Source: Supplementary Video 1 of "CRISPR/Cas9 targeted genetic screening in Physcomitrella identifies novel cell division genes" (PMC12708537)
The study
The authors chose 216 little-characterised moss genes, most of them co-expressed with known mitotic genes, targeted them with CRISPR/Cas9, and examined selected mutants and tagged proteins by live imaging.

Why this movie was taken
It is part of the first live imaging of two independent CRISPR lines, each with frameshift mutations in both CYR1 and CYR2. Left panel: cyr1cyr2 #1; right panel: cyr1cyr2 #2. Each shows an apical caulonemal cell. GFP-tubulin (green) marks microtubules (MTs); histone H2B-RFP (magenta) marks chromosomes. There is no control panel. Spinning-disk confocal, single focal plane, one image every 2 min; the printed clock runs from -4 to 80 min. The paper's figures set time zero at nuclear envelope breakdown; the caption does not say so for this movie. The right panel is blank in the last frame, so its recording seems to stop earlier. Scale bar 10 µm.

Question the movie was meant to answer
How do microtubules and chromosomes behave over time in cells of these two double-mutant lines?

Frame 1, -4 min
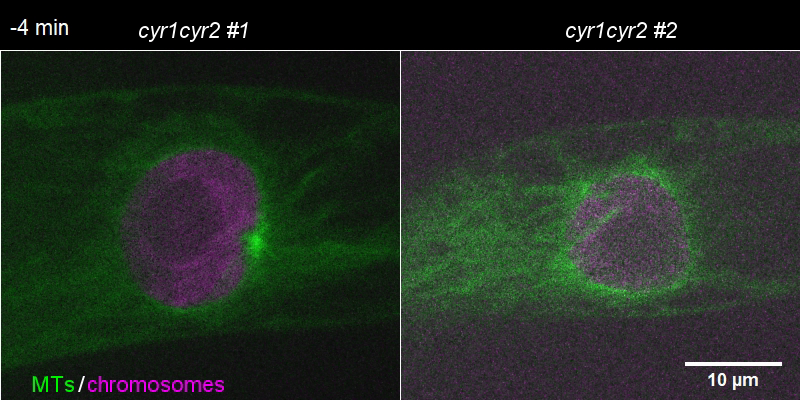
The apical caulonemal cell is the dividing stem cell at the tip of a moss filament. It has no centrosomes, and earlier work found no preprophase band in these cells. Microtubules instead gather around the prophase nucleus and, after envelope breakdown, build a bipolar spindle that aligns and separates the chromosomes. A phragmoplast then forms between the daughter nuclei and expands outward, guiding vesicles that make the cell plate. Here CYR1 and CYR2 are both disrupted, so the cells test whether any of these steps needs the pair. With no control alongside, normal timing and shape must come from other work.

Both cells still appear to be before envelope breakdown, probably in late G2 or prophase. H2B fills a bounded nucleus without resolved rod-like chromosomes, tubulin is largely kept out, and in line #1 a large H2B-poor region is probably the nucleolus. Microtubules already crowd the nuclear surface: line #1 has a bright focus sitting in a dent of the nucleus, while line #2 has a broader perinuclear cage and a straight bundle across the nucleus, probably lying in an envelope groove. Such dents could come from microtubules pushing on the envelope. Perinuclear enrichment is expected before moss mitosis, so nothing here can yet be called a mutant defect.

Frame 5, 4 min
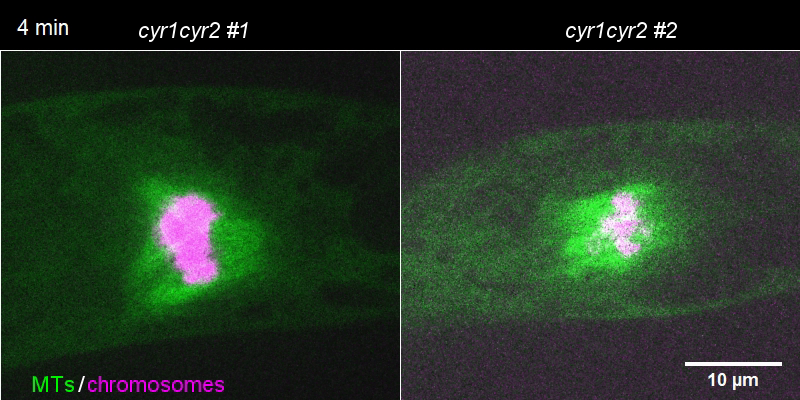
Both cells have broken down the nuclear envelope and are building spindles around their chromosomes, so losing CYR1 and CYR2 blocks neither step. The smooth nuclear outline is lost around 0 min, which supports that as envelope breakdown: chromatin in line #1 turns clumpy as its nucleolar region shrinks, and tubulin enters the nuclear area in line #2. Within 2 min the chromosomes draw into a compact mass, and by 4 min they form a rough, uneven plate, so congression is probably still under way.

Line #1's microtubule focus fans out against the chromosomes, suggesting that this prophase array seeds one half-spindle; the opposite side fills in later. Cytoplasmic filaments fade as spindle tubulin brightens, probably through turnover and new nucleation near chromatin. Both spindles look lopsided: line #1 is splayed on one side, and line #2 has more tubulin on one side. At this early stage and in a single plane, that could be immaturity or tilt rather than a mutant defect.

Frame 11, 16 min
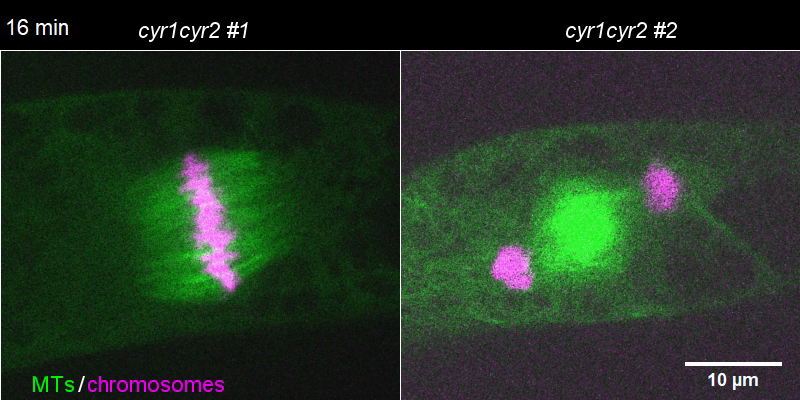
The two cells have now diverged: line #2 has segregated its chromosomes, while line #1 is still in metaphase at 16 min. In line #2 the plate is narrow by 8-10 min and sister chromatids part by 12 min. The sets then move from about 6 to 16 µm apart in 2 min, so pulling toward the poles is probably joined by spindle elongation. Trailing H2B at 12 min is gone by 14 min, leaving no visible bridge in this plane. Microtubules leave the polar regions and concentrate between the sets, then shorten and broaden by 16 min, probably becoming a phragmoplast. The division axis is oblique, as is common in caulonemata.

Line #1 completes congression but widens its plate from roughly 9 to 14-15 µm within a broad, blunt-ended spindle. The delay could reflect checkpoint signalling, and the large plate could mean extra chromosomes; neither is tested here. Both spindles grew more symmetrical, so their earlier lopsidedness was probably immaturity.

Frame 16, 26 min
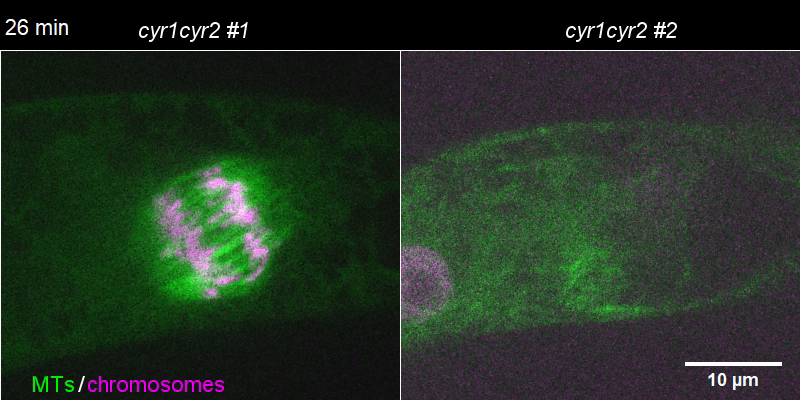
Line #1 has finally entered anaphase, between 24 and 26 min, about 14 min after line #2. In a control (GH) cell from the same study chromosomes separate between 8 and 10 min, so line #2 is near normal and line #1 clearly late. Line #1's plate lengthened only slightly more, to about 15 µm, before splitting, so the delay was a temporary metaphase hold, consistent with a checkpoint eventually satisfied or overridden. The sister sets are now about 6 µm apart with microtubules running between them. H2B strands still span the gap, especially at the spindle edges; they could be late-separating arms or lagging chromatids, and line #2's trailing chromatin soon cleared.

Line #2 leaves mitosis but loses its phragmoplast early. The array never spans more than about 10 µm of a cell roughly 21 µm wide, narrows, breaks into bundles by 20 min and is almost gone by 22 min. Both nuclei keep nearly the same brightness across that step, so focus loss does not explain it; premature disassembly without outward expansion is likely. In the control cell the array still fills the cell at 24 min and then condenses at both walls. Only a weak tubulin patch remains near one cortex at 24-26 min. Without a membrane marker, plate completion is unknown.

Line #2's daughter nuclei swell as chromatin decondenses. The one in the dense cytoplasm regains a probable nucleolus by 20 min and moves away from the division site. It is probably the tipward daughter, because caulonemal cells keep their large vacuole basally [PMC3476433]. The vacuole-side nucleus leaves the plane.

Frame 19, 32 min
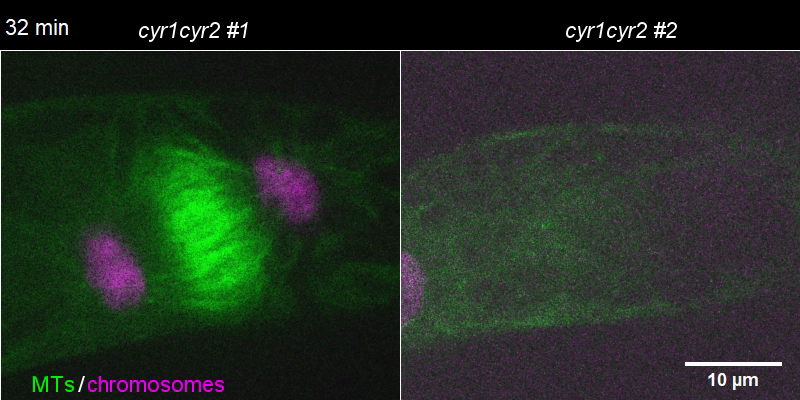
Line #1 finishes anaphase quickly and turns its spindle midzone into a phragmoplast, so the long metaphase hold impaired neither movement nor the start of cytokinesis. The chromatid sets move from about 6 to 14 µm apart by 28 min and 19 µm by 30 min, then nearly stop. The H2B strands between them clear by 28 min, so they were probably trailing arms or late chromatids; no bridge remains in this plane. Such brief lagging, of 4 min or less, did not block cytokinesis in other moss work [PMC6433463]. Each set rounds up, and H2B is smoother and dimmer by 32 min, suggesting early decondensation.

Microtubules leave the chromosome sets and form a shorter, denser array that spans about 17-18 µm, as expected when new microtubules are added at phragmoplast edges. Its centre is still filled, so central disassembly has not begun. Fine cytoplasmic filaments are also returning.

In line #2, the residual tubulin becomes a weak central haze at 28-30 min and then fades, while the nucleus in the dense cytoplasm moves farther toward the probable tip. In the control cell both phragmoplast edges are still bright at the walls at 32 min; none is seen here, which supports early loss of the array. Whether a plate formed is still unknown.

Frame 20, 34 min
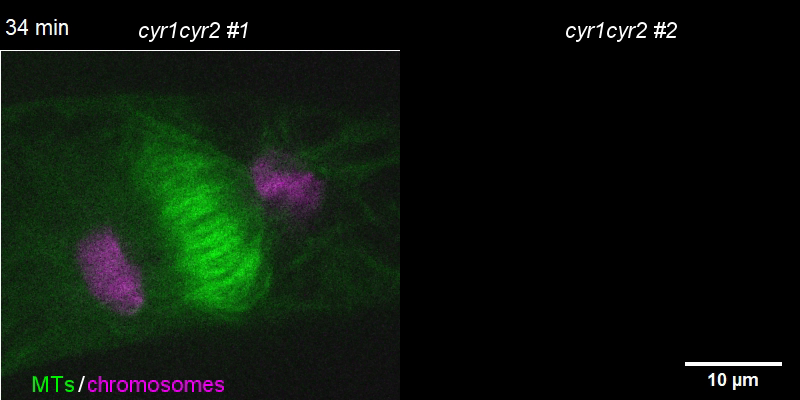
Line #1's phragmoplast is now expanding toward the side walls, carrying the division zone across the cell. The array widens from about 17-18 to roughly 20 µm: a fainter flank reaches toward one side wall, while the opposite edge stays bright and curves close to the other. Tubulin dims through the middle and separates into comb-like parallel bundles, probably because microtubules there are starting to depolymerise while new ones form at the edges. The centre is not yet cleared, so this is early expansion, and the oblique plane is kept.

The daughter chromatin masses stay about 20 µm apart. The one on the vacuolated side of the cell, probably the basal daughter because caulonemal apical cells keep their large vacuole at the base [PMC3476433], becomes irregular and indented, perhaps from microtubule pushing, uneven decondensation or tilt in the focal plane. Filaments now radiate through the cytoplasm around it, extending the interphase-like network's recovery.

Line #2's recording has ended, so its blank panel is not a cell response, and its plate formation remains unresolved.

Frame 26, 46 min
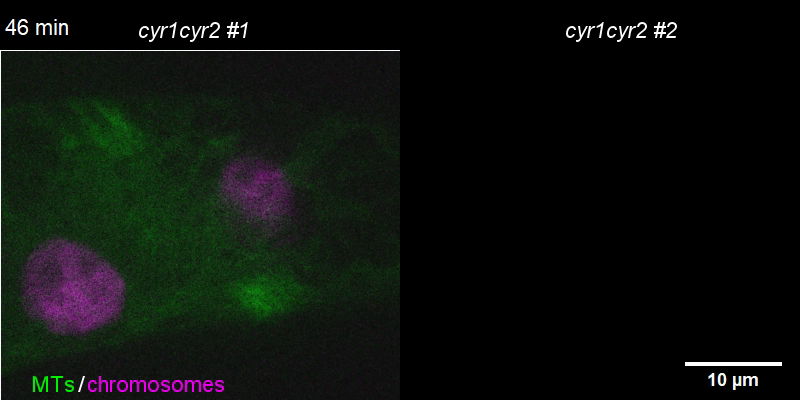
Line #1's phragmoplast reaches both side walls, but its edges do not stay docked there. One flank condenses near a wall by 38 min, the comb-like centre disappears by about 40 min, and two bright edge arrays then lie near opposite walls, together spanning about 24 µm. Microtubules are probably being lost behind the edges while new ones add outward. Line #2 never showed such a clear pair of edges.

From 40 to 46 min both arrays broaden and fade while drifting apart along the walls: one moves about 4 µm toward the dense-cytoplasm, probably tipward, end and the other about 3 µm toward the vacuolated end, so their centres go from about 16 to 22 µm apart. In the control cell from the same study, docked edges shift only about 1 µm over a similar time. Poor anchoring at the cortex is therefore possible, and fusion of a plate with the wall is unproven without a membrane marker.

The nucleus in the dense cytoplasm swells and rounds to about 10.5 µm as it shifts probably tipward, and H2B-poor patches from about 42 min probably mark returning nucleoli. The vacuole-side nucleus lags, appearing lobed and smaller before rounding by 46 min; part of it may lie out of focus. It stays close to the division site.

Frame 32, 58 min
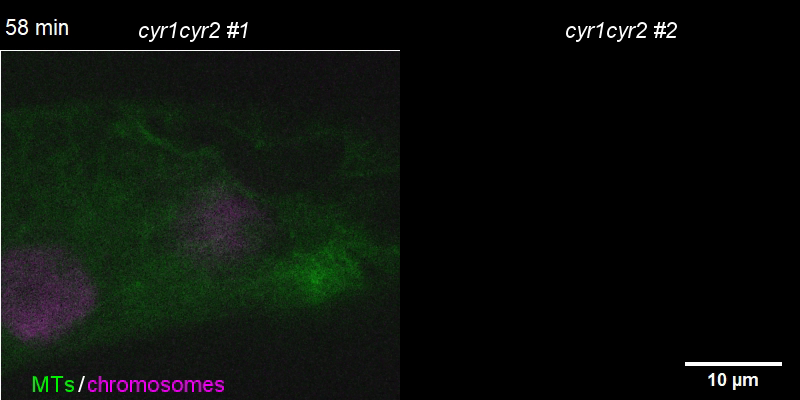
Line #1's late cytokinetic arrays slide farther apart along the walls instead of disassembling in place as docked arrays should. From 46 to 52 min one array moves about 10 µm beside its wall toward the dense-cytoplasm, probably tipward, end, fading as it leaves the field. The opposite array stays put at first, with filaments fanning from it toward the nearby nucleus at 48-52 min. It then elongates and shifts about 6 µm toward the vacuolated, probably basal, end between 52 and 58 min. It covers nearly twice the area by 56 min while dimming, so its microtubules are spreading more than multiplying. A detached phragmoplast edge fits this; a newly nucleated, phragmoplast-like array cannot be excluded.

Both nuclei move tipward: the vacuole-side nucleus by about 5 µm and its sister by about 3 µm, so they come only slightly closer. By 58 min the vacuole-side nucleus overlaps the line where the plate should lie. No boundary is visible between the nuclei. This raises the possibility of an absent or incomplete plate, though a curved, displaced plate or one outside this plane would fit too. Microtubules linking the nuclear region to the cortex could pull the nucleus. Its blurring and dimming are probably focus loss, not chromatin loss.

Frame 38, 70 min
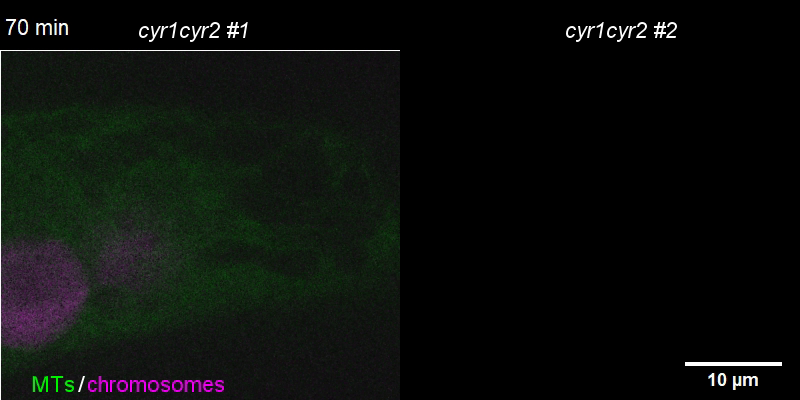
Line #1 now looks like a binucleate cell whose cytokinesis has failed. The vacuole-side nucleus travels about 10 µm toward the probable tip, passing where the plate should lie, and by 70 min almost touches its sister, closing a gap of about 8 µm. Its sister hardly moves, so this is not whole-cell drift. In other moss work, a nucleus moving without restraint by a plate is the sign used to score failed cytokinesis [PMC6433463]. No boundary appears between the nuclei, and a continuous cytoplasmic tubulin network surrounds both. A plate may have started and been lost, or never sealed; a strongly curved plate outside this plane is less likely but possible without a membrane marker.

The remaining array slides farther toward the vacuolated, probably basal, end, spreads and fades, becoming indistinct by 66 min, probably by depolymerising without docking. Filaments then run through cytoplasmic strands between tubulin-poor regions, probably vacuoles, as interphase organisation returns. Kinesins help to position moss nuclei [PMC8298521]; here, with no wall intervening, such motors could draw the vacuole-side nucleus after its sister. The sister nucleus stays near 11 µm across, while its partner stays blurred, probably partly out of focus.

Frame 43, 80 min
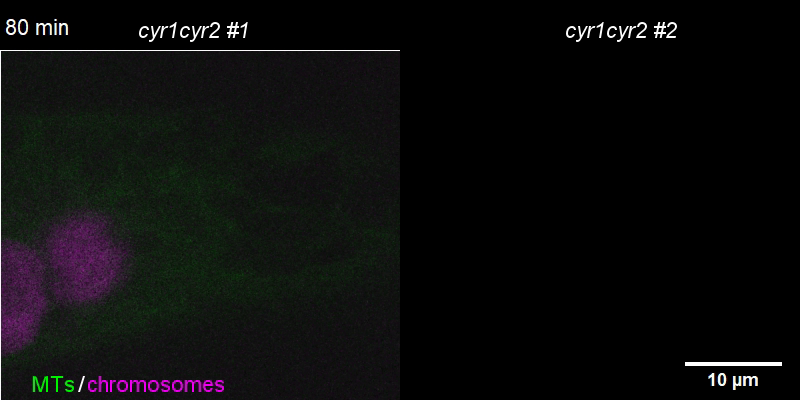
Line #1 ends as what looks like one cell holding two separate interphase nuclei, supporting failed cytokinesis after successful chromosome segregation. The sisters now travel together toward the dense-cytoplasm, probably tipward, end: the trailing vacuole-side nucleus moves about 5 µm and the leading one 4-5 µm, partly leaving the field. The cell outline barely shifts, so this is probably transport along a shared microtubule network, perhaps the route that normally carries an apical nucleus tipward, or the sisters are physically linked; a finished plate between them would be hard to reconcile with their close contact. At 74 min a pointed extension of the trailing nucleus reaches its sister, but a dark seam persists, so nuclear fusion is not seen.

The trailing nucleus regains H2B signal and a rounded outline 8-9 µm across, confirming that its earlier dimming was mostly focus loss. Fine filaments persist, but no phragmoplast re-forms to attempt a second plate. The weaker tubulin could reflect bleaching or focus.

Line #2's outcome remains unknown, and without a membrane marker or control this movie alone cannot prove plate loss or assign it to CYR1/CYR2.

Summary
In moss apical cells, microtubules gather at the prophase nucleus, build an acentrosomal spindle, and then form a phragmoplast that should expand to the walls and guide cell plate assembly. Both double-mutant cells broke down the nuclear envelope near 0 min and built bipolar spindles. Line #2 entered anaphase by 12 min, close to control timing (8-10 min), and had a compact midzone array at 16 min. That array never spanned more than about half the cell and was almost gone by 22 min; the recording ended before 34 min with plate completion unknown. Line #1 held in metaphase until 24-26 min, then separated its chromatids to about 19 µm without a lasting bridge. Its phragmoplast widened from 32 min, cleared centrally by about 40 min and reached near both walls. Instead of staying docked, the edge arrays drifted apart from about 40 min, faster after 46 min, and the last one vanished by 66 min. The vacuole-side, probably basal, nucleus crossed the expected plate position and nearly touched its sister by 70 min. Both then moved toward the probable tip and remained distinct at 80 min.

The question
The movie answers this partly. Both cells assemble spindles, align chromosomes and separate them (16 and 34 min), although line #1 stays longer in metaphase. In line #1 the phragmoplast forms and expands (34 min), but its edges leave the division plane (46-58 min), and two nuclei end side by side with no visible boundary (80 min). This strongly suggests failed cytokinesis at a late step, probably plate completion, attachment or stability. Line #2 segregates normally but loses its phragmoplast before it expands, whereas a control cell from the same study keeps both edges at the walls until at least 34 min; failure is likely but not shown. Another line #2 cell, in a companion movie, did expand its phragmoplast to the walls and then formed a secondary one, so the defect varies. With one cell per line, one plane, no membrane marker and no control here, neither frequency nor cause can be established.

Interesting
First, line #1 starts with a larger nucleus (roughly 14-17 versus 12-13 µm), then forms a wide metaphase plate and delays anaphase. An earlier failed division may have made it polyploid, with slower checkpoint satisfaction. In other moss work, some cells that failed cytokinesis divided again with a single spindle [PMC6433463]. Confidence is low to moderate; DNA content, chromosome counts and checkpoint inhibition would test this.

Second, line #1's phragmoplast edges reach near the walls, then slide apart, although H2B strands cleared within about 2 min of being seen, too briefly to explain failure by lagging chromosomes as in kinetochore knockdowns [PMC6433463]. The plate may fail to anchor or may collapse, leaving the edges unrestrained. The movement is clear but its mechanism is uncertain. Imaging plate membrane, callose and microtubules in three dimensions, with wild-type and rescued lines, would separate these possibilities.

Third, the sister nuclei meet and travel together without visibly fusing, probably toward the tip. Motors on a shared microtubule network could move them; cytoplasmic flow is less likely, since streaming is reported absent in this moss [PMC9072379]. I am confident of the approach, not its cause, and the tip itself lies outside the field. Brief microtubule depolymerisation or motor mutants would test it, and longer imaging would show whether the nuclei fuse or share a spindle at the next mitosis.

